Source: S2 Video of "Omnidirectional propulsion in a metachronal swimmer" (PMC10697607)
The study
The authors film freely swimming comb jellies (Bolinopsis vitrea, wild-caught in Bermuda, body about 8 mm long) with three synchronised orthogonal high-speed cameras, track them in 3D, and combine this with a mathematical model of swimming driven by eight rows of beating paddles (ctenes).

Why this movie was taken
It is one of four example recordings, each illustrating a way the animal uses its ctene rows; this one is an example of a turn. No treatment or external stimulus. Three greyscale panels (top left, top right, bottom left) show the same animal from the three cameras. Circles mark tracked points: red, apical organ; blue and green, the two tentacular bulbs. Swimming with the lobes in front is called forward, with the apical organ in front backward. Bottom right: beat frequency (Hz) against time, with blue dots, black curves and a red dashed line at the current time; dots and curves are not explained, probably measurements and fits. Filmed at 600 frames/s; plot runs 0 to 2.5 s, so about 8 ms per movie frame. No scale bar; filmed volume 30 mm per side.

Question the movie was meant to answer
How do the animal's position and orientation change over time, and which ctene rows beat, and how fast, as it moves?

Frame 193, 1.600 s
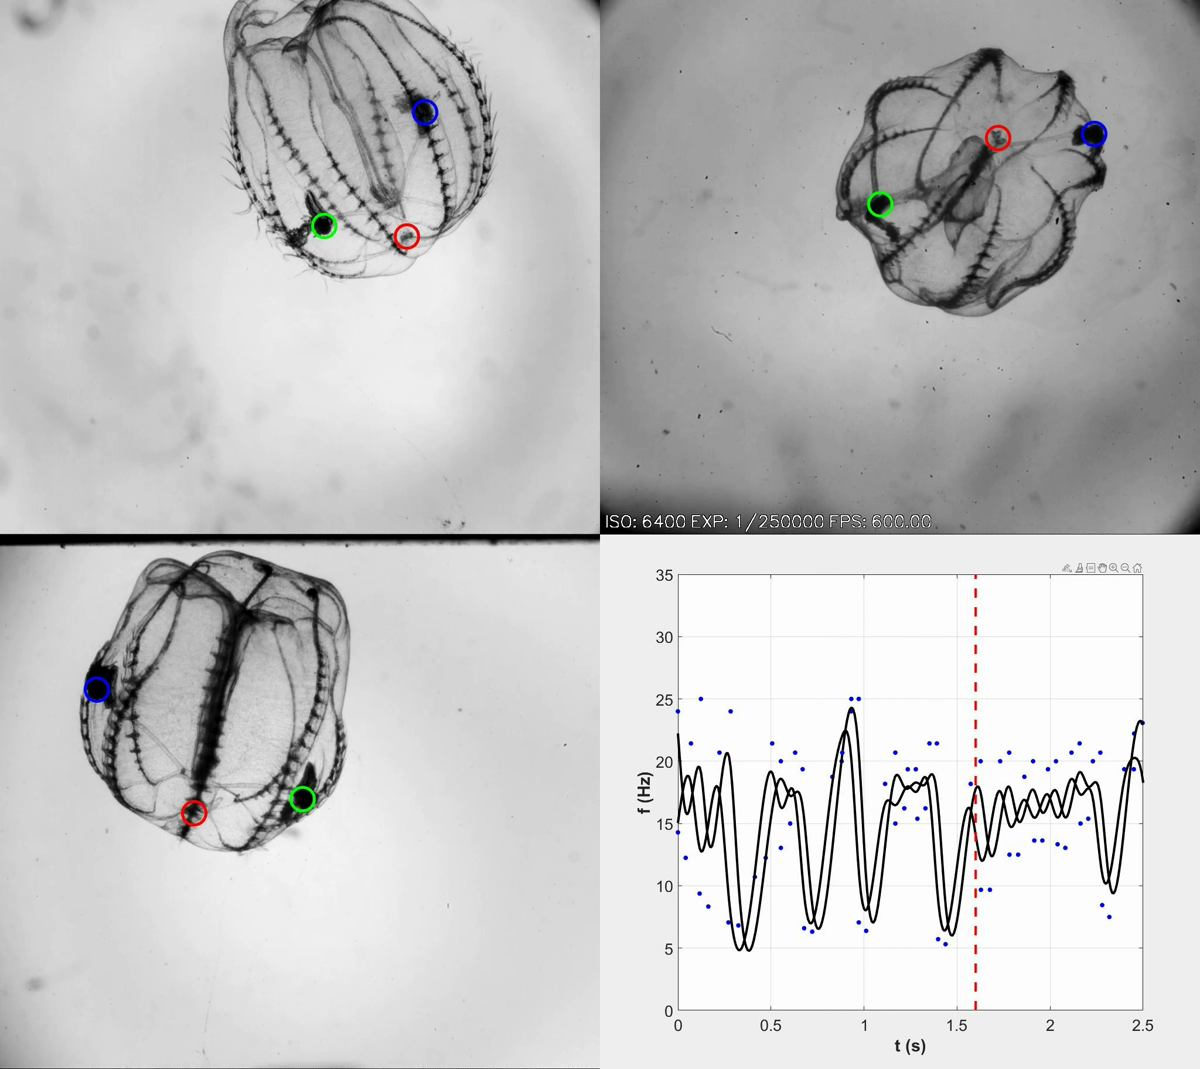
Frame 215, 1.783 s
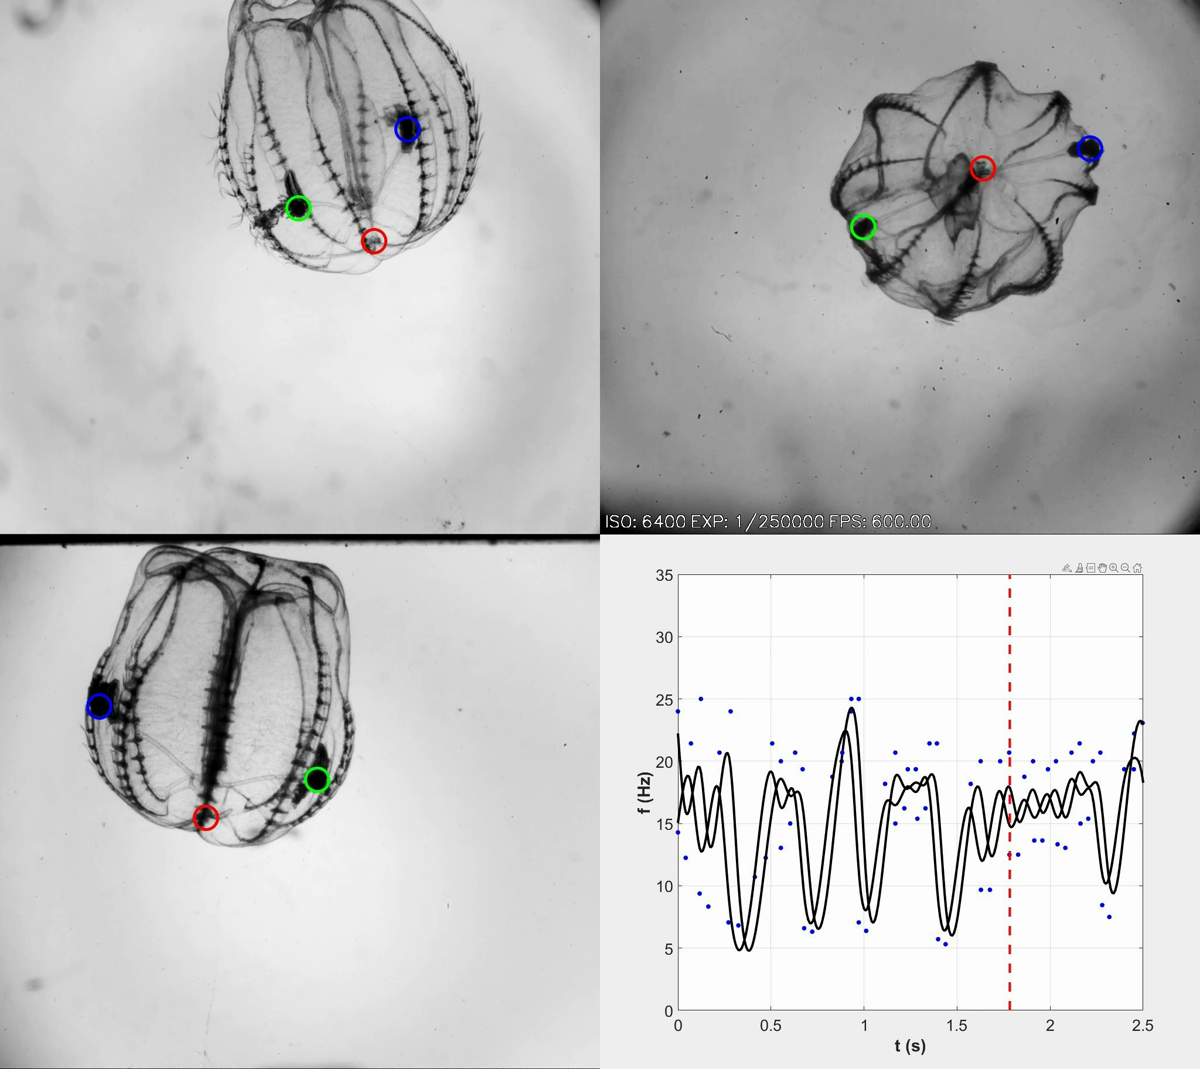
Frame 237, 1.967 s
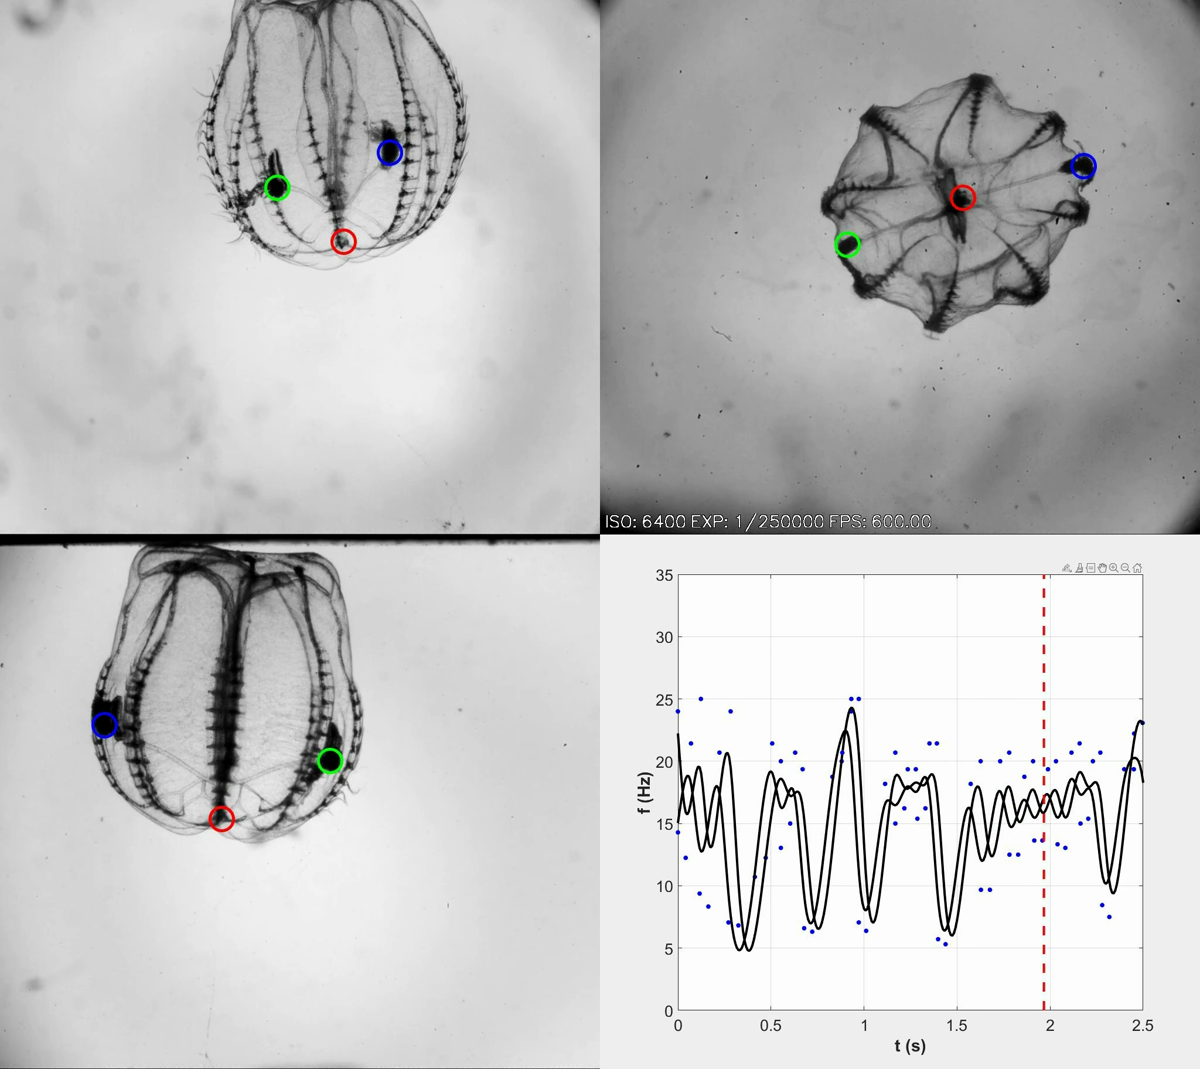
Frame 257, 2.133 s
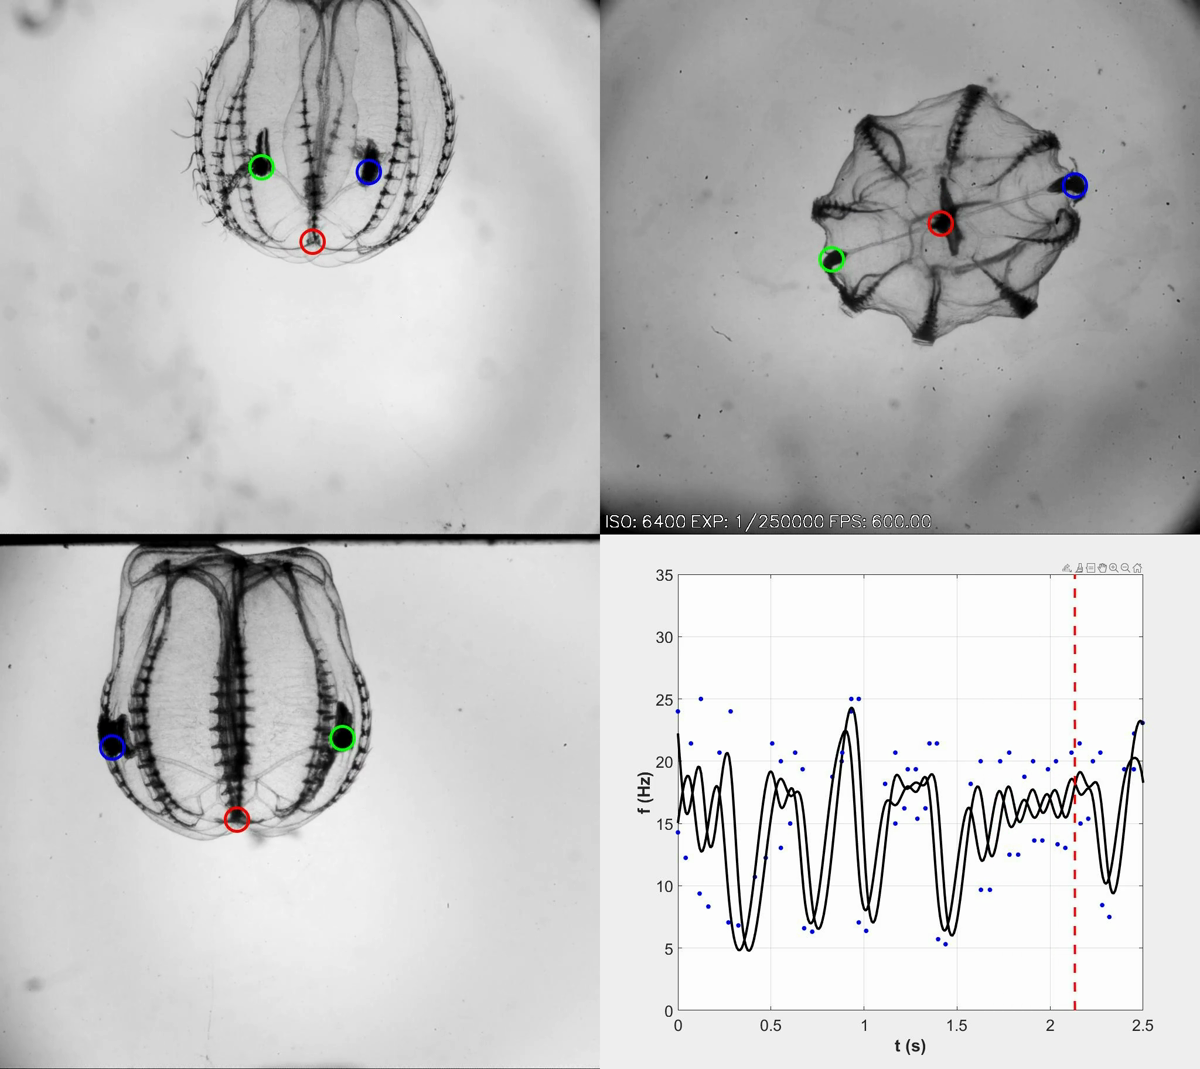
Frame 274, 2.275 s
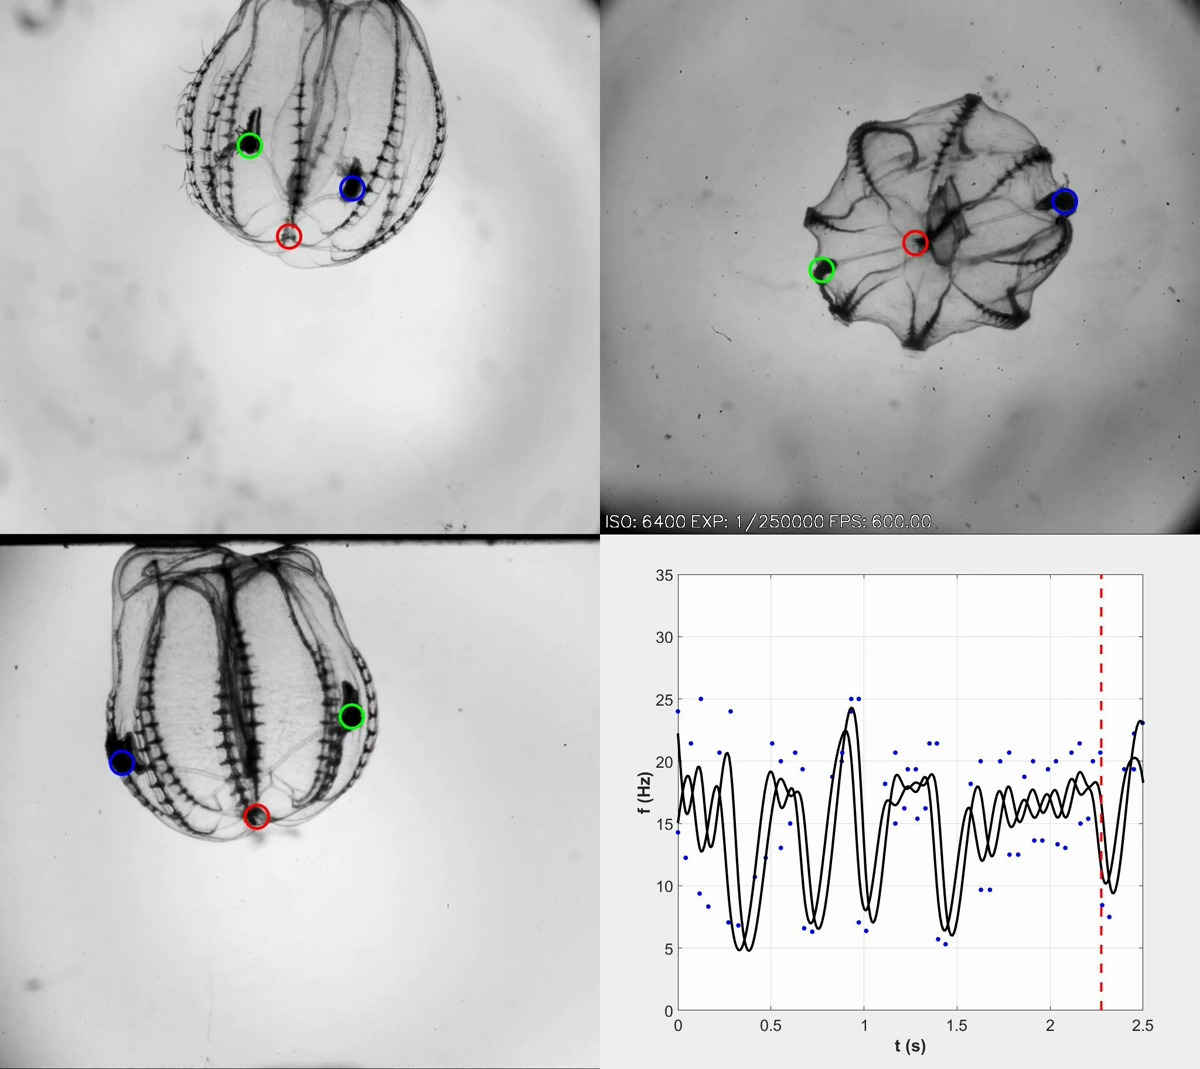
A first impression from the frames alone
After the longest pause the beat alternates short and long, and the alternation shrinks over successive beats. Seen: from about 1.6 s, beats of about 0.05 s alternate with longer ones of 0.08-0.10 s. By 1.8-1.97 s the longer ones are about 0.075 s, and by 2.13 s the alternation is roughly 13-15 against 20-21 Hz before the points gather near 18-19 Hz. Paired ctene flicks beside the green bulb show the same doublets, while the smoothed curves hide them. Inference: a decaying two-beat alternation is what an excitable pacemaker or ciliary relay with incomplete recovery does after a disturbance, as in beat-to-beat alternans of other excitable systems. Two competing pacing inputs could also produce it.

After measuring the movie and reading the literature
Comb-row beats come in pairs during a turn
In one filmed turn of one comb jelly, the two driving rows mostly beat in pairs about 48 ms apart while the gap between pairs lengthens and shortens; the authors plotted these timings but judged the oscillation largely an artefact.

Two tests this finding most needs could not be run: recording the balancers with the rows, and checking another turn of the same mode. What follows is one animal, one turn, two rows.

A comb jelly turns by beating some of its eight comb rows harder than others. Here two rows, 4 and 5, drive the turn. The first reader saw that after the longest pause their beats alternate short and long, and that the alternation fades.

The alternation is real. Each plotted dot marks the start of a beat interval, and dot plus period lands on the next dot. From 1.57 s both rows alternate strictly (P=0.018 and 0.029). I then ignored the plot and followed ctene tips beyond the body outline. All 7 pairs after 1.55 s appear, 44-49 ms apart, and both beats are found in 75 of 84 position-by-pair checks along the row, against 8 of 72 mid-gap controls. The definition of frequency cannot produce that.

The description needs correcting. Pairs fill the record: 14 of 18 beat groups in one row and 15 of 17 in the other. Alternation grows before the first pause as well as shrinking after a later one. Mainly the long interval changes. It never becomes even; another long gap follows.

This speaks against a disturbed oscillator relaxing to a steady beat. Evidence is not one-sided: in row A the short interval does depend on the preceding long one and on cycle length, while in row B it does not. A paired drive with a modulated gap fits best, but that is inference. Two coupled inputs remain possible, since one row's second beat falls 2-10 ms after the other's first in 6 of 6 pairs. Whether the two rows share a quadrant is unclear: Fig 6A suggests yes, the row numbering may suggest no.

None of four other movies shows pairs, but none is of this mode, and the negatives are by eye. Fig S5, mode 3, shows none either.

The source plots the data in Fig S3. The authors called the oscillation largely an artefact of how frequency is defined and smoothed it. The pixels disagree with that reason. The nearest other paper opened, PMC10272528, reports bursts and inhibition of comb cilia; PMC12912722 reports coordinated balancer arrests. What is left as new is the pairing with a near-constant inner interval, in a single turn.

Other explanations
(a) Decaying alternans from incomplete recovery, about 12%. For: the long intervals fall overall after 1.6 s; in row A the short interval depends on the preceding long one (rho +0.60, P=0.018). Against: no such dependence in B (-0.16); the short beat does not lengthen as the long one shortens; the alternation also grows. (b) Two pacing inputs, for example neighbouring quadrants driving both rows, about 22%. For: A's second beat falls 2-10 ms after B's first in 6 of 6 pairs. Against: inner interval is nearer fixed delay than fixed phase, which does not fit two independent pacers; the coincidence depends on marking position. Fig 6A draws mode 1 drive in one quadrant, but rows 7-8 forming a pair in S1 Text would put 4 and 5 in different quadrants if numbered alike; unresolved. (c) Marking or the definition f=1/T, under 5%: pixels show the pairs. (d) Two rows overlapping in projection, about 5%: strong peaks keep step with one row's marks and the authors used three views, but no second view resolves the row throughout.

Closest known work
PMC10697607 (source, opened): same data plotted, oscillation judged largely artefact. PMC10272528 (nearest other; passages opened): comb cilia of Pleurobrachia show bursts and inhibitory episodes, removed by high Mg2+; Bolinopsis infundibulum is more regular, up to about 20 Hz. Same: patterned, non-uniform comb beating. Different: no paired beats or interval series in the passages read. PMC12912722 (passages opened): Mnemiopsis balancer cilia arrest and re-beat in coordination between quadrants; upstream control, no two-beat pattern in the passages read. Left as new: beat pairs with near-constant inner interval and varying gap, in one turn. Seven searches found no such report; older ctenophore physiology was not reachable.

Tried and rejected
Dot chaining at 12 ms tolerance merged the rows; at 3.5 ms it still merged A into B after 1.78 s, so sequences were assigned by hand from dot times and statistics rerun. Between 0.85 and 1.45 s overlapping rows give extra pixel peaks; those intervals are not used. Opposite-side single waves near 0.34, 0.67, 1.02 and 1.49 s lie close to driving-row pauses, but none is seen at the 2.3 s pause. S3 interval extraction mixed two curves and a later chain stopped after 5 dots; discarded.

